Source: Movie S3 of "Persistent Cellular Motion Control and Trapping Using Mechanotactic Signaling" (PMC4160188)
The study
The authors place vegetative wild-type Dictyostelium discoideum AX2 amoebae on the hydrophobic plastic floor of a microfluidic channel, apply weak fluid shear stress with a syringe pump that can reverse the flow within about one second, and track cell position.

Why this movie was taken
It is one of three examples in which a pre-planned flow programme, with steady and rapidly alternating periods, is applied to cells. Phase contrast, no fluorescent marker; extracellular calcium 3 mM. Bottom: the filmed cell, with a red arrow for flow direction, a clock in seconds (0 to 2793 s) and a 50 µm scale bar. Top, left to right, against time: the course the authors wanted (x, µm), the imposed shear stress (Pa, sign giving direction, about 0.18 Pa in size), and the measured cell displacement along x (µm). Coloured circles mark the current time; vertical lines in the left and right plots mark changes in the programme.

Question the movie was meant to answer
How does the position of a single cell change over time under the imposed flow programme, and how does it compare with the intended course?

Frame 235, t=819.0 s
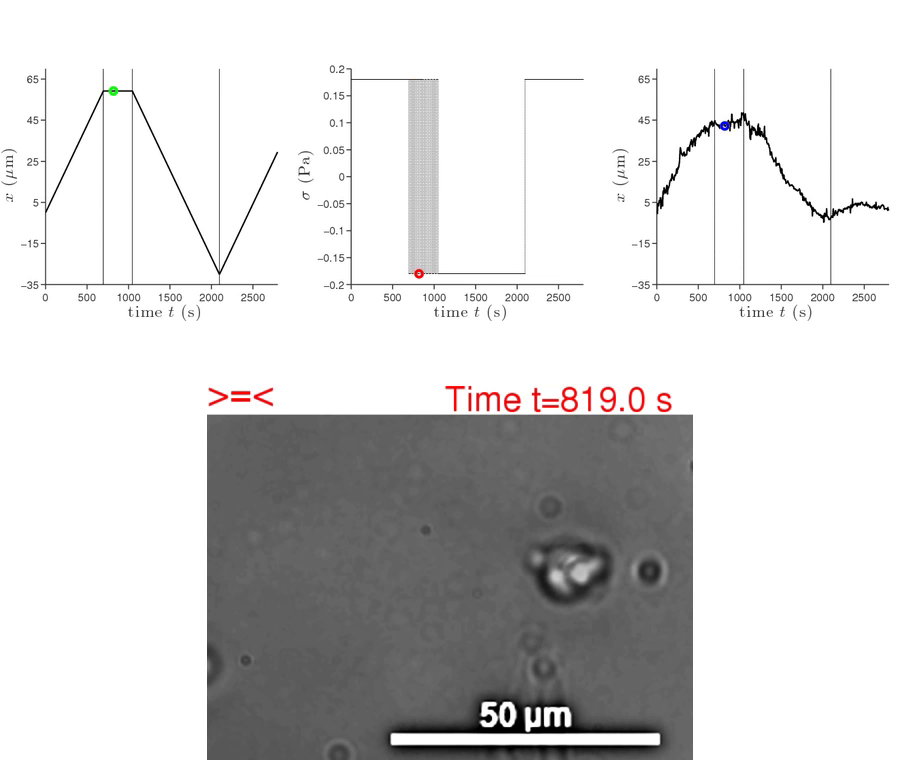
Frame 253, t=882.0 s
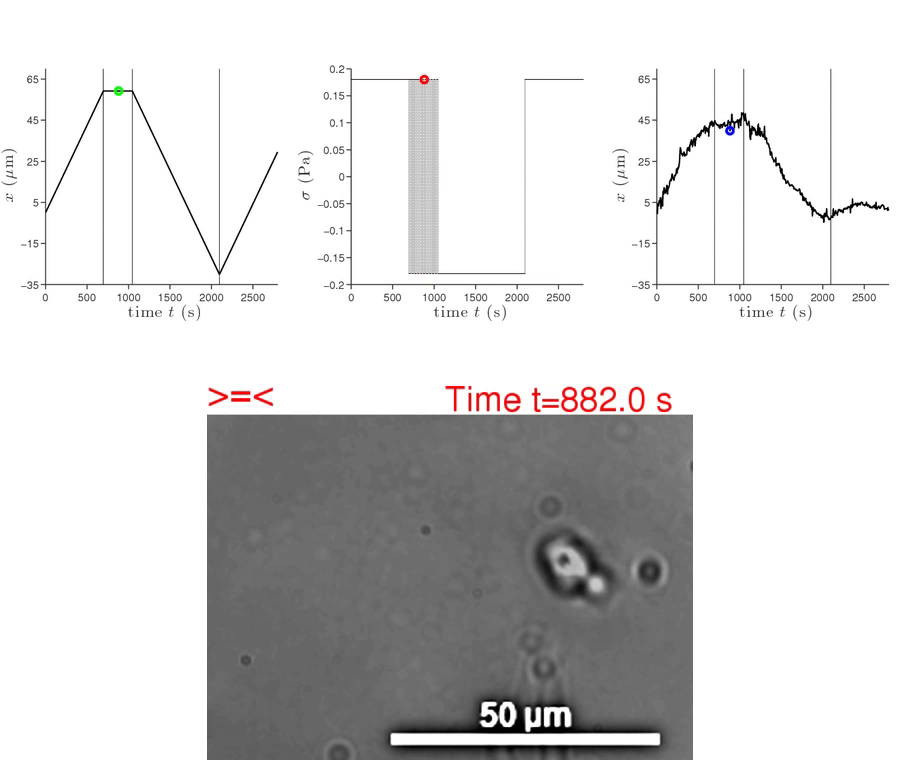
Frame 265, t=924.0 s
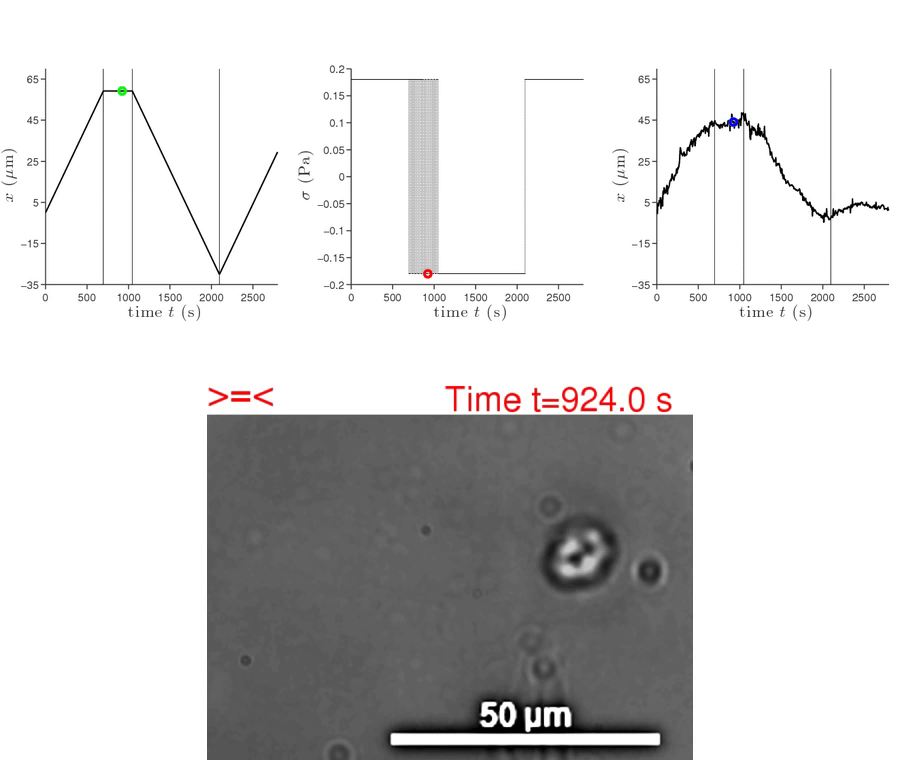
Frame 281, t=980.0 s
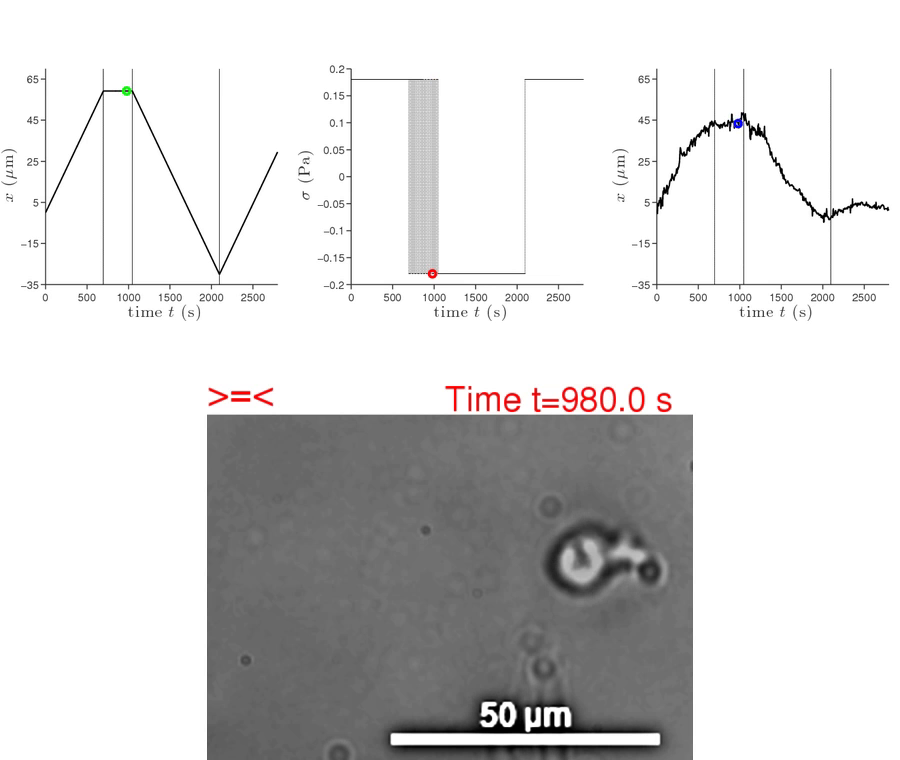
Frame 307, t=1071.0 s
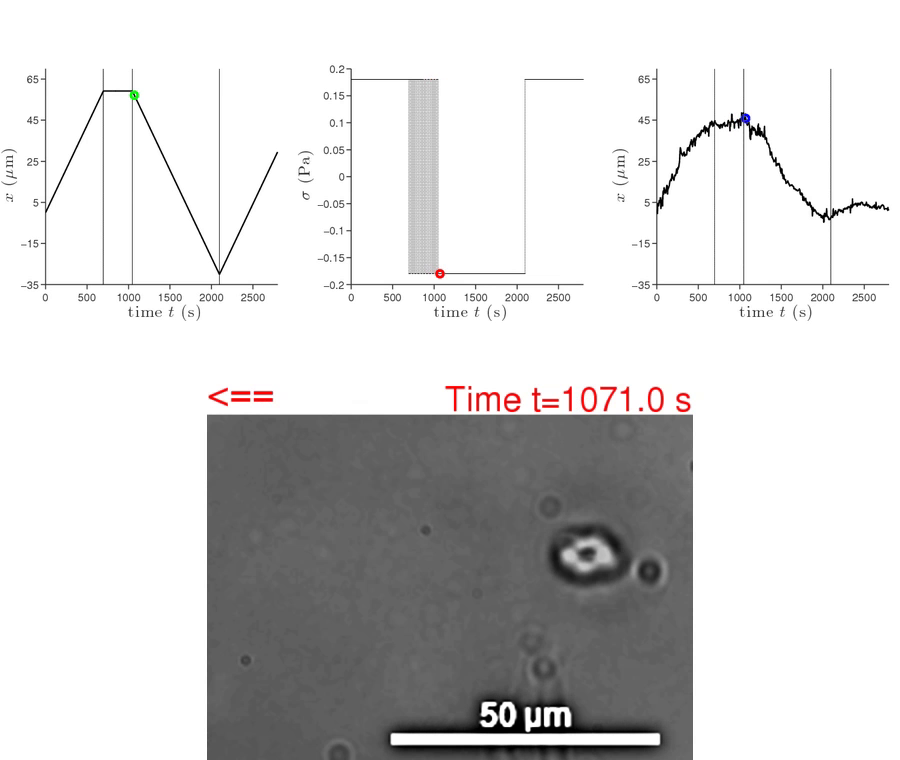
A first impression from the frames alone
The 'held' cell is not stationary: it moves about 5 µm crosswise while its position along the flow stays nearly fixed. The cell is reported as holding its place because only displacement along x is plotted. Judged against the large stuck object, however, the body centre lies about 3 µm to one side of that object's level at 714 s. It lies about 2 to 3 µm to the other side by 924 s, and is still there at 1071 s. The shift is roughly 5 to 6 µm, most of it before 924 s (my estimate from the contact sheets). The earlier notes describe crosswise protrusions but not this travel. Alternation may cancel the cue along x and leave the neutral axis free, so that self-driven crawling continues sideways rather than stopping. A crosswise shift also argues against passive drag, because the flow has no intended component on that axis. The cell also drifts crosswise in steady flow (about 5 µm by 224 s and again between about 1666 and 1918 s), so alternation may simply expose ordinary wandering.

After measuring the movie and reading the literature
A 'trapped' amoeba still wanders sideways
An amoeba described as held in place by a rapidly reversing flow really did shift about 3 to 6 µm across the flow, but it moved a similar amount along the flow, and tracking five cells shows that reversal removes the guided motion along the flow without consistently adding sideways motion.

No zero-flow movie and no cytoskeletal marker exist here, so why the cell moves is untested. What can be tested is whether it moves.

When the flow reverses every 14 s, the main cell's along-flow position levels off and the authors call it trapped. The first reader saw it slide crosswise, correctly. Its centroid moves from 31.3 to 25.4 µm between 714 and 924 s, body included. Those times sit near a peak and a trough; averages give 3.4 to 5 µm. Stationary spots hold to about 0.02 µm, making stage drift very unlikely.

The implied contrast does not hold. The cell also gained 3 to 4 µm along the flow in that window, and its crosswise shift is unexceptional against its own steady-flow steps (p = 0.38).

Across the three movies I tracked five cells. Along-flow mean-squared displacement fell under alternation in 5 of 5. Crosswise displacement clearly rose in 1, was similar in 2 and fell in 2. Steps became less aligned with the flow in 5 of 5, with rms 1.87 µm along and 1.94 across per 56 s. The pooled mean absolute cosine, 0.54 (0.40-0.68 resampling cells), includes 0.637, the random value. Alternation thus removes guidance; it does not reliably push cells sideways.

Several results limit this. Crosswise displacement grew well beyond short-term noise in three cells but little or not at all in two, which were nearly stationary. Four of five cells lie below the random cosine, so a mild crosswise preference is not excluded (p = 0.12). Three cells come from a movie reversing every 26 s, slower than the paper's trapping limit; the two at 14 s give only 12 steps and a wide interval (0.41-0.80). My test for forward-back stepping was too weak to exclude it.

The paper plots only along-flow position for these courses and shows crosswise position only in steady flow. It reports that trapped cells keep some speed, about 0.055-0.07 µm/s, close to its no-flow value near 0.045. Its 'fairly high' directionality reads about 0.64. If that is a mean absolute cosine, as the wording suggests, it equals chance; the axis label leaves the definition open.

The nearest opened work, PMC6112078, already showed random-direction movement of AX2 cells under balanced electric pulses. What is new is a small shear-flow example. The authors' 283 and 298 cells at short switching periods could decide it.

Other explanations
1) Alternation specifically promotes crosswise crawling (neutral axis freed): about 12%. For: main-cell y MSD rises from 2.3 to 5.2 µm²; 17 of 27 steps more crosswise. Against: y MSD clearly raised in 1 of 5 cells; that step count is compatible with chance.
2) Outline and shape noise rather than travel: about 7% for the main cell, where the new level persists and MSD grows; it is the likelier account of the two S1 cells with little growth.
3) Passive drag or secondary crosswise flow: about 4%. Methods state uniform shear direction in the observation area; S1 neighbours move with mixed signs. Not measured directly.
4) Stage or registration drift: under 2%. Spots fixed; S1 cells' crosswise steps not in common (r 0.35, -0.20, -0.37). Spots could lie off the floor; layouts differ between movies by eye, against camera dust.
5) Interaction with the bead touched around 980-1036 s: cannot cause the earlier shift, may affect later position.

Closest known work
Nearest opened: PMC6112078 (passages). Dictyostelium AX2 in electrically balanced bipolar pulses at 5 or 10 Hz moved in random directions (directedness 0.15 and 0.004, n = 240). Same: a balanced alternating cue leaves unguided movement. Differs: electric cue, much faster alternation, raised speed. Left as new: only that individual cells under reversing shear show the same kind of thing, in five cells.
PMC4160188 (source, opened): reports speed of trapped cells, not crosswise travel.
PMC7500600 (passages): field reversed every 30 min; related by cue reversal only.
Meier et al. 2011: not opened; known only through the source paper.
PMC8415421, PMC3919814, PMC11592243: search openings only.

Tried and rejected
Stage drift: five spots, debris layouts. Threshold dependence. Enhanced crosswise motion in alternation: clear in only 1 of 5 cells. Failures: first debris script; first two tracks of the third S1 cell lost after frame 7, redone with a tighter mask, no gaps. Positive control: tracked x of the main cell, 44.5 µm at 700 s and -2.9 at 2100 s, agrees with the plotted course. Stepping with the current flow: no consistent sign by lag, but the same signed measure gives only 0.17-0.26 in steady flow, so it is insensitive and does not exclude the authors' forward-back stepping. Short-lag |cos| is pulled towards 0.637 by centroid noise: with 3.5-7 s smoothing it did not differ in one S1 cell (0.66 both), and at 28 s pooled values were 0.60 vs 0.69. The same bias could affect the paper's 0.64. A test of all authors' trapped cells and a no-flow comparison cannot be run.

